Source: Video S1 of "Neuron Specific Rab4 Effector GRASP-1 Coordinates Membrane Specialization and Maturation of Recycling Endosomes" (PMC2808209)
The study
The authors look at how membrane and receptors are sorted and recycled through endosomes in neuronal dendrites. They study GRASP-1, a protein first found as a partner of the scaffold protein GRIP, using cultured rat hippocampal neurons, HeLa cells and biochemistry.

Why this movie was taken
It is part of the basic description of where GRASP-1 is in living neurons. Primary hippocampal neurons (from embryonic day 18 rats) were transfected with GFP-Rab4 and mRFP-GRASP-1; no drug or stimulus is mentioned. Rab4 is a small GTPase involved in endosomal recycling to the plasma membrane. Left panel: GFP-Rab4. Right panel: mRFP-GRASP-1, same field, both in greyscale. The two channels were taken alternately (near-simultaneously) by TIRF microscopy with a 100x objective at 37°C. One frame every 2 s for 3 min, 91 frames; the clock at lower right reads min:s. Playback is 30x sped up. No scale bar is shown.

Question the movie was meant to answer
How are the GFP-Rab4 and mRFP-GRASP-1 signals distributed relative to each other in a living neuron, and how does each behave over time?

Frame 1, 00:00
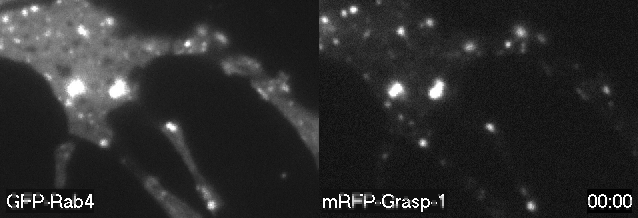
This hippocampal neuron is sorting internalised membrane in its soma and dendrites, where early endosomes return receptors and lipid to the surface directly or through recycling endosomes. Rab4 drives part of that return. In its GTP-bound form it sits on endosomal membrane and recruits effectors; in its GDP-bound form it is extracted into the cytosol by GDI. GRASP-1, known as a partner of the receptor scaffold GRIP, is being tested here for whether it shares and travels with Rab4 compartments.

Both pools of Rab4 are visible: a haze filling the soma and neurites, probably largely cytosolic, and bright endosomal puncta. Small dark patches in the haze are probably organelles that exclude it. GRASP-1 has much less haze, so more of its detectable signal is on discrete structures. Most bright GRASP-1 puncta have a Rab4 counterpart, including two large somatic bodies and spots at both ends of an isolated neurite stretch. Relative brightness varies, though: one GRASP-1 spot at the base of the upper dendrite has only weak Rab4. The large bodies may be endosome clusters or endosomes enlarged by overexpression. TIRF shows only membrane near the coverslip, so the gaps along neurites probably mark where they lift away. One frame cannot yet show whether the two proteins move together.

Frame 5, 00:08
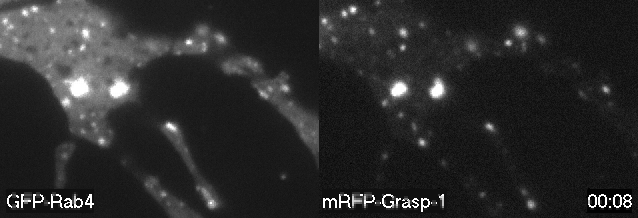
The neuron's endosomes are already rearranging, and in two places Rab4 and GRASP-1 change together. In the upper soma, one bright double-labelled punctum loses most of both signals between 00:00 and 00:02 while a fainter neighbour stays, probably by moving out of the evanescent field. Nearby, an elongated Rab4 structure carries a GRASP-1 spot. By 00:06 a smaller punctum appears just beside it in both channels, and by 00:08 that punctum is brighter while the Rab4 parent has become shorter and rounder. This would fit a tubular endosome dividing, with both proteins kept on each piece, but a separate double-labelled endosome entering the evanescent field would look similar.

Most of the brightest compartments stay put, including the two large somatic bodies and the spots at the ends of the isolated neurite, so they are probably tethered or too bulky to move quickly. Smaller puncta near the lower soma shift between frames. The left large body shows a short Rab4 extension at 00:08, with no clear GRASP-1 equivalent, perhaps a tubule or a passing endosome. The endosome at the upper dendrite base dims in GRASP-1 and, less clearly, in Rab4, so axial movement is somewhat likelier than GRASP-1 loss.

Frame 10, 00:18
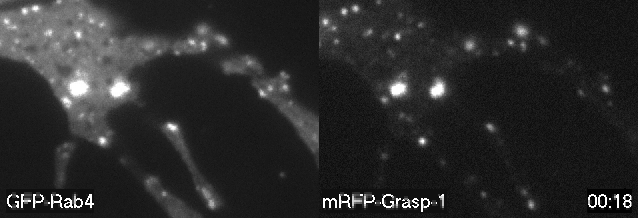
The neuron keeps Rab4 and GRASP-1 together as one endosome pair rearranges, the first good sign here that they share a moving carrier. In the upper soma, the larger endosome fades sharply between 00:12 and 00:14. Its small companion then shifts toward the vacated area and brightens by 00:18, in both channels. This weakens the earlier division reading: two separate endosomes passing through the evanescent field, or pieces rejoining, fit as well.

The GRASP-1 spot at the upper dendrite base gradually regains brightness, so its earlier dimming was reversible. Axial movement of the endosome now looks likelier than lasting protein loss, though rebinding remains possible.

The left large body stays anchored while its edge changes. Its side extension is gone by 00:10, and Rab4 signal bulges from its upper margin from 00:14, with a small GRASP-1 projection there by 00:18. It is probably exchanging tubules or small endosomes with its surroundings, but no cargo transfer can be seen.

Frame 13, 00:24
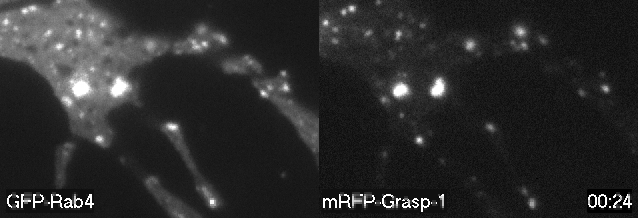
The neuron now moves one Rab4 compartment with its GRASP-1 still attached. The bright endosome at the lower tip of the soma creeps sideways from 00:18 to 00:22, then nearly stops, and both signals shift the same way by a similar distance. This is cleaner evidence for a shared carrier than the earlier rearranging pair, because a single compartment can be followed throughout. Its short, slow shift could be a brief motor pull or the drift of a loosely tethered endosome; the movie cannot separate these.

Nearby, two faint GRASP-1 puncta separate by 00:20. The one nearer the tip fades by 00:22, probably by leaving the evanescent field, and its Rab4 is too weak to follow. The other stays, with a steady Rab4 partner at the same place. In the lower neurite, a bright double-labelled punctum that had stayed put since the start loses both signals between 00:22 and 00:24. Joint loss in one frame interval points to a whole carrier leaving the imaged layer, although fusion with the plasma membrane cannot be excluded.

The two large bodies remain anchored but keep remodelling. The left one's GRASP-1 projection spreads into a weak cap and dims, while the right one's upper lobe becomes more prominent, perhaps as endosomes cluster or rearrange there.

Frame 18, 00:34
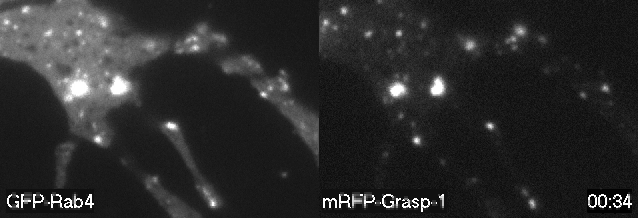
The neuron reshuffles endosomes at two sites, beside the left large body and in the upper dendrite. The Rab4 compartment at that body's lower flank divides into two lobes, creeps inward and abuts the body by 00:34. GRASP-1 there weakens sharply after 00:26 and shows no clear inward movement of its own. This fits docking and supports the large body being a meeting point for endosomes. The two remain distinguishable, so fusion is not shown.

In the upper dendrite, just beyond its base, one endosome moves back toward the soma between 00:24 and 00:32 and settles among its neighbours. Rab4 and GRASP-1 peaks keep matching as the group rearranges, which extends the shared-carrier evidence into the dendrite.

In the upper soma, a punctum sharpens beside a steadier one by 00:30, persists at 00:32 and is almost gone by 00:34, in both channels. Joint appearance and loss suggest one carrier entering and leaving the evanescent field. Exocytosis is possible, but nothing here marks it. Another somatic Rab4 punctum fades by 00:28 without a clear GRASP-1 partner, so some Rab4 endosomes probably carry little GRASP-1. The right large body stays anchored while its upper lobe keeps changing shape.

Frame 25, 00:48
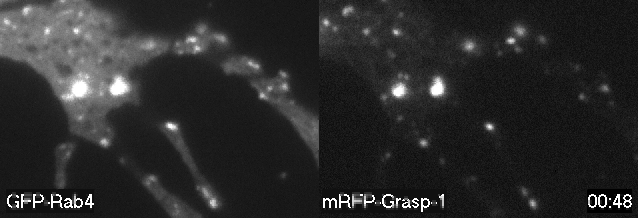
The neuron carries the endosome at the lower somatic tip back to about where it started, with Rab4 and GRASP-1 still together. It pauses until 00:36, returns along the tip mainly by 00:40 and stays there, and both signals follow and dim. A reversal along the same short path favours a tethered endosome pulled back and forth over steady transport in one direction, although opposing motors would look similar. Beside it, a small double-labelled punctum approaches from inside the soma by 00:38-00:40 and is nearly gone by 00:44.

The left large body keeps its flanking Rab4 compartment for the whole interval, first as a slanting arm and by 00:48 as a sideways extension. Such lasting contact suggests docking or a tubular connection rather than a passing encounter, but still does not show fusion. GRASP-1 is much weaker on this arm than on the body. Above the body, small GRASP-1 puncta become clearer by 00:48, near faint Rab4 puncta, probably as endosomes gather there.

In the upper dendrite, two adjacent GRASP-1 puncta draw together by 00:42, and the single punctum then brightens by 00:46-00:48 where Rab4 was already strong. Convergence may explain part of the rise; recruitment or axial movement could explain the rest.

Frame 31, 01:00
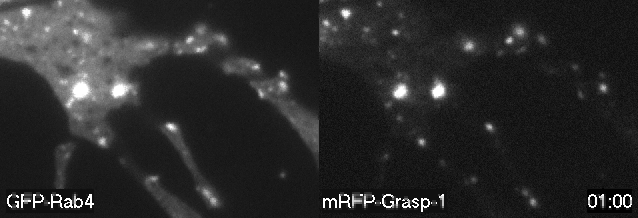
The neuron shifts a small elongated Rab4 carrier a short way toward the left large body, weak further support for a meeting point for endosomes. The carrier appears in the soma beside the body at 00:56, lies slightly closer at 00:58 and is a short bar, still separate from the body, at 01:00. A faint GRASP-1 signal seems to accompany it, but is too weak to follow securely. A motor pull is possible, but the shift is too short to call directed transport, and fusion is not shown.

The same body's flanking Rab4 arm swings from sideways to slanting and thins, with weak GRASP-1 near its outer end by 01:00. This looks more like a tubule under tension than a round docked endosome, though continuity with the body remains unproven. The right body also extends a thin Rab4 process by 00:58, then loses most of its upper lobe by 01:00.

In the upper soma, one endosome brightens in both channels. A Rab4 companion appears beside another at 00:54 with weak GRASP-1, which is almost gone by 00:58 while Rab4 stays bright. Axial movement should dim both, so GRASP-1 may have left that membrane, or a separate GRASP-1 endosome may only have passed by.

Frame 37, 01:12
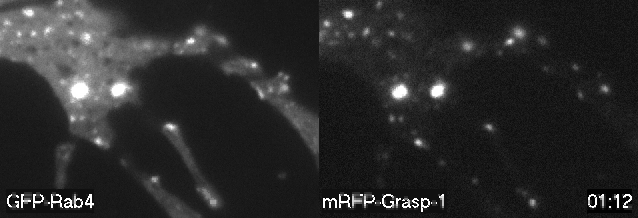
The neuron now draws one small double-labelled endosome away from the left large body, so traffic at this site runs outward as well as inward. The Rab4 arm shortens from 01:02, leaving a distinct punctum below the body. The GRASP-1 spot at its outer end recedes steadily with that Rab4, ending beside a nearly stationary GRASP-1 punctum by 01:12. This is a longer shared run than the small shifts at the lower tip. A tubule pinching off is plausible, but release of a docked endosome fits equally well, so tension in a continuous tubule was not established. The slow, even retreat suggests a weak or tethered motor pull.

In the upper soma, a Rab4 cluster brightens about twofold by 01:08 and stays bright at 01:12. GRASP-1 there also about doubles at 01:08, then falls back to its earlier level by 01:12. Axial movement should change both alike, so this hints at brief GRASP-1 binding, though the signal is weak and a passing endosome would look similar. The long-lived double-labelled endosome beside the cluster shifts away from it, dimming and partly recovering in both channels.

The lower-tip endosome shifts again along the path it took at first, with both proteins. The large bodies remain anchored, and the right one's upper lobe briefly regrows.

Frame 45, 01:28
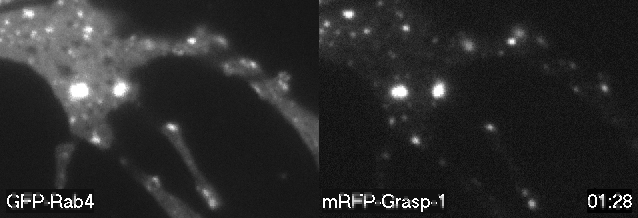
The neuron moves a long-lived double-labelled endosome of the upper soma onto the neighbouring Rab4 cluster. That endosome holds its place until 01:24, starts toward the cluster by 01:26 and most probably is the bright GRASP-1 spot lying on it at 01:28, because the old place is then empty. Rab4 takes the same path and forms the upper member of a bright pair, while the lower member carries little GRASP-1. So the GRASP-1 rise here is best read as an arriving carrier, not as GRASP-1 rebinding to the Rab4 membrane. Such a quick step fits a motor pull, although no motor is labelled.

In the lower neurite, a compact Rab4 spot opens through a short bar and a hook at 01:22 into a small ring by 01:28, around a dark centre that was already there. Its GRASP-1 partner, bright until 01:22, falls by about half and is left as a faint trace on the same side. A curling tubule, or an endosome spreading around an unlabelled organelle, would both fit.

The left large body broadens in both channels, and the right one loses its side extension and becomes more upright, so these anchored compartments probably rearrange with both proteins retained. In the upper dendrite, one endosome slips a short way toward the soma between 01:26 and 01:28, with both labels.

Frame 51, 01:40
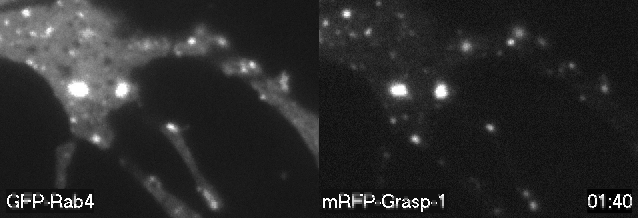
The neuron brings a double-labelled endosome of the upper dendrite back to the place it had just left, moving it away from the soma. Its GRASP-1 punctum advances from 01:28 to about 01:34, then stops, and a Rab4 spot ends at the matching position. This adds to the shared-carrier evidence in the dendrite. A short slip and return fits a tethered endosome or intermittent motor pulling, although the motor is not identified.

In the upper soma, the endosome that joined the Rab4 cluster passes on to its far edge by 01:32, as a Rab4 knob with GRASP-1. A second, fainter double-labelled punctum comes in from the cell edge and lies beside it at 01:34-01:36. GRASP-1 then dims in steps and almost disappears by 01:40, with the Rab4 knob fading too, so departure from the evanescent field fits better than selective GRASP-1 release. Meanwhile, a Rab4 punctum becomes clear at the lower-left somatic margin with weaker GRASP-1, visible at 01:38.

The two large bodies stay anchored and labelled. The isolated neurite shows a fine Rab4 side process without visible GRASP-1 by 01:36-01:40, either a filopodium filled with cytosolic Rab4 or an endosomal tubule. The Rab4 ring in the lower neurite persists and faint GRASP-1 lies along part of it as an arc by 01:36-01:40, so its GRASP-1 partner has spread as well as weakened.

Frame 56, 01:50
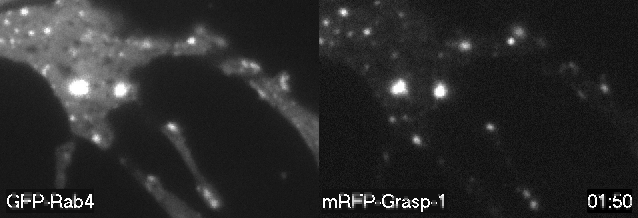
The neuron carries an endosome along the lower-left margin of the soma with both proteins aboard. A faint GRASP-1 punctum moves steadily from 01:42 toward the large bodies, and Rab4 shifts the same way, from a compact spot at 01:44 to a hooked shape by 01:50. Such directional movement fits weak motor transport along the cell edge.

In the upper dendrite, a compact double-labelled compartment spreads into an arc in both channels between 01:48 and 01:50. It is probably an endosome drawn out into a tubule, with GRASP-1 retained on the Rab4 membrane, although neighbouring vesicles lining up could look alike.

The left large body's GRASP-1 notches briefly at 01:44, then rises into an upper lobe by 01:50, after a faint punctum appears above it at 01:48. Local endosome joining or internal rearrangement are both possible.

The Rab4 ring in the lower neurite gathers mostly into a spot on one side by 01:48-01:50, with a GRASP-1 spot there again. Its centre stays dark, so an endosome that spreads and gathers beside an unlabelled organelle is as likely as a tubule that curls and closes.

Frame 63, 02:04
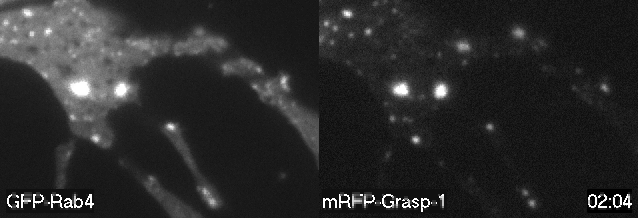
The neuron moves a bright double-labelled endosome of the upper dendrite abruptly away from the soma and then loses both of its signals together. It had stayed nearly still, just beyond the dendrite base. At 01:54 that place is empty in both channels and a bright spot lies farther out, GRASP-1 a little behind Rab4, as expected if a moving carrier is imaged in one channel and then the other. By 01:56 both are gone, while the neighbouring GRASP-1 endosome stays. Joint loss within 2 s of a fast step argues against bleaching and fits transport deeper into the dendrite; fusion with the plasma membrane is possible, but no cargo marker tests it.

Farther out, the arc-shaped compartment resolves into faint, separate GRASP-1 puncta by 01:54, and its Rab4 later becomes dimmer and smoother. The earlier tubule reading is therefore less secure: a tubule may have divided, or the arc may have been neighbouring vesicles.

At the lower-left somatic margin, the endosome that had moved toward the large bodies turns back along the edge by 01:56-01:58, its Rab4 clearly and GRASP-1 more faintly, so its run was not sustained. The left large body loses its upper GRASP-1 lobe by 01:54 and broadens sideways, remodelling while anchored. In the upper soma, one bright endosome shifts slightly after 01:56 in both channels, again consistent with a shared carrier.

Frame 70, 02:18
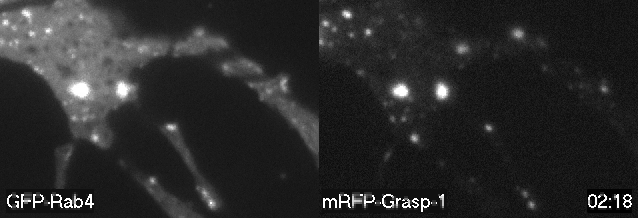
The neuron keeps a small group of endosomes changing shape below the left large body, with GRASP-1 on parts of it. Beside a steady Rab4 punctum at the somatic margin, a flat Rab4 bar tilts into a short slanting streak by 02:08, becomes a compact spot by 02:14-02:16, then looks like a row of spots again by 02:18. Small GRASP-1 puncta stay in the same area, ending mainly as a close pair. A flexible tubule seen at changing angles or vesicles shuffling together both fit; division is not shown.

Higher on that margin, Rab4 puncta gather around a persistent one by 02:12, condense to one bright spot by 02:16 and are dimmer by 02:18. GRASP-1 puncta lie at the same places, as a pair at 02:12-02:14 and one clearer spot by 02:18, weak but enough to show that this group shares both proteins.

In the lower neurite, the Rab4 structure that had formed a ring is again compact, with a weak GRASP-1 spot on it. The large bodies remain anchored and double-labelled, so the overall distribution is stable while smaller endosomes turn over.

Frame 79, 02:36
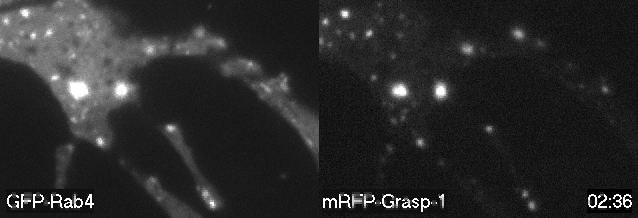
The neuron brings the endosome at the base of the upper dendrite back into the imaged layer while nudging it away from the soma, with Rab4 and GRASP-1 aboard. Both signals blur and dim around 02:28, then sharpen by 02:36 slightly farther out. This strengthens the earlier axial-movement reading over GRASP-1 loss and rebinding. The lower-tip endosome, displaced since 01:16, starts back toward its original place from about 02:24 with both labels. This second return supports back-and-forth movement of a tethered endosome over one-way transport.

Between 02:30 and 02:36 the double-labelled endosome at the somatic margin leaves the edge and moves in beside the left large body. Rab4 is already on its way at 02:34, GRASP-1 is at the same new place by 02:36, and the spot it occupied on the margin is then empty in both channels. Movement of that endosome is therefore likelier than a new one rising from deeper cytoplasm.

Below that body, the Rab4 bar stands upright by 02:24 and stays so, with GRASP-1 along it, favouring a turning tubule over shuffling vesicles. In the lower neurite, the compact Rab4 structure loosens again and a second Rab4 spot shows across its dark centre around 02:24-02:28, with only faint GRASP-1.

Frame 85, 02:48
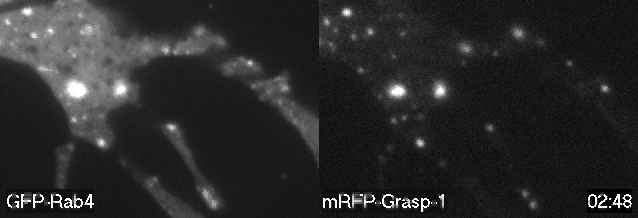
The neuron sends the Rab4 endosome beside the left large body back out to its old place on the somatic margin, with GRASP-1 aboard. It holds until 02:38, leaves by 02:40, meets the edge at 02:42 and is back in place by 02:44-02:46, while its GRASP-1 punctum takes the same path. Such an out-and-back trip suits a tethered carrier. By 02:48 Rab4 is drawn into a thin streak there, probably a tubule under motor pull, though no motor is labelled.

In the far part of the upper dendrite, one endosome gains GRASP-1 about threefold from 02:36 to 02:48 while its Rab4 rises less than half. Axial movement alone should raise both alike, so GRASP-1 recruitment is plausible, although a GRASP-1-rich endosome joining it would look the same. Just beyond the dendrite base, Rab4 puncta sharpen from 02:40, one with weak GRASP-1, and the base endosome blurs again.

Below the left body, the upright Rab4 bar lies partly flat at 02:44, then resolves into separate spots by 02:46-02:48 beside the steady punctum. GRASP-1 also forms a row of three, so either a tubule divided with both proteins on each piece, or the bar was adjoining vesicles. My preference for a single turning tubule is now weaker. In the upper soma, a Rab4 cluster enlarges while GRASP-1 stays confined to one punctum at its edge, so their overlap remains incomplete.

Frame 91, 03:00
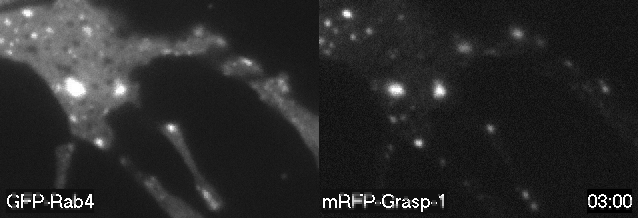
The neuron again gathers small Rab4 endosomes at the left large body, ending the movie with its distribution unchanged overall. The thin streak at the somatic margin is gone by 02:50, and a weak double-labelled punctum lies between the margin and the body at the same moment, perhaps the same carrier. More Rab4 puncta appear and form a cluster against the body's flank by 02:56, and at 03:00 a Rab4 spot still lies there while the body's Rab4 becomes more elongated. GRASP-1 on these puncta is faint but mostly at matching places, so they probably share both proteins; fusion with the body is not shown.

In the lower neurite, a compact double-labelled punctum appears at 02:56-02:58 and dims by 03:00. Below the large body, the row of GRASP-1 puncta loses its outer member, and Rab4 beside the steady punctum weakens. The lower-tip endosome shifts slightly with both labels. In the upper dendrite, the Rab4 spot that had gained GRASP-1 lengthens into an arc as its GRASP-1 falls by about half, so their ratio still varies.

Over three minutes, most bright GRASP-1 structures carry Rab4, and several move or vanish with both. This supports shared endosomes with incomplete overlap, but does not show what GRASP-1 does there.

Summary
Rab4 marks endosomes that help return internalised membrane to the surface. This neuron holds a diffuse, probably cytosolic, Rab4 pool plus labelled endosomes, whereas GRASP-1 signal is mainly punctate. Two large double-labelled somatic bodies stay near their starting places for three minutes, shifting slightly and remodelling, while smaller endosomes turn over around them. A Rab4 compartment closes on the left body by 00:34 and a double-labelled endosome is drawn away from it by 01:12, so this is probably a meeting point; neither fusion nor cargo exchange is shown.

Much of the movement is back and forth. The lower-tip endosome shifts by 00:32, returns by 00:40, shifts again by 01:16, stays displaced until about 02:20 and has largely returned by 02:48, always with both proteins. The endosome at the somatic margin moves toward the left body and back twice (01:42-01:58, 02:32-02:46). Tethered endosomes, pulled intermittently, fit this better than steady transport. Faster steps also occur: one endosome crosses to a Rab4 cluster in the upper soma (01:24-01:28), and one in the upper dendrite moves outward and loses both signals (01:52-01:56), probably by leaving the evanescent field.

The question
The movie answers this well for distribution and partly for behaviour. About 88% of bright GRASP-1 puncta have a Rab4 punctum at the same place, against 3-7% when one channel is displaced; about 73% of bright Rab4 puncta have GRASP-1. Brightness ratios vary and some puncta are dominated by one protein, which argues against channel bleed-through as the sole explanation. In epithelial cancer cells, GRASP-1 is a known Rab4a effector recovered by proximity labelling (PMC10323252), so shared membranes are expected.

Large compartments persist, while smaller ones shift, change shape, appear or vanish. Shared movement is best supported at the lower somatic tip throughout, below the left body (00:58-01:12) and at the somatic margin (02:34-02:46). Joint loss is clearest at 00:22-00:24 and 01:54-01:56. The two are not locked together: in the far upper dendrite GRASP-1 rises several-fold from 02:36 to 02:54 while Rab4 rises much less. GRASP-1 signal falls by roughly a third over the movie, probably through bleaching, so slow ratio drifts mean little. Overexpression and one cell limit generality, and function is untested.

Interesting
1. Two bright GRASP-1 endosomes, at the upper dendrite base and a little farther out, carry relatively little Rab4 throughout. At the base, GRASP-1 varies about threefold and Rab4 varies with it, so the two proteins do share that compartment. It could be a recycling stage that is shedding Rab4. I am confident of the imbalance, unsure of its meaning. Staining endogenous proteins with Rab11 and EEA1, then tracking Rab conversion, would test it.

2. The left large body repeatedly gains and loses neighbouring endosomes (00:34, 00:58-01:12, 02:34-02:46, 02:50-03:00). It could be a sorting hub or an overexpression-induced cluster. I am moderately sure of the encounters, not of exchange. Labelled transferrin, photoactivated Rab4, correlative electron microscopy and endogenous tagging could distinguish these.

3. A Rab4 structure in the lower neurite opens into a ring (01:22-01:28), persists to 01:40 and gathers to one side by 01:50, around a centre that is dark throughout. GRASP-1, bright on the compact spot, weakens and spreads along part of the ring. It may be a curling tubule, or an endosome spreading around an unlabelled organelle. I am confident of the shape change, less so of its cause. Super-resolution imaging with membrane and organelle markers, and microtubule disruption, would test it.

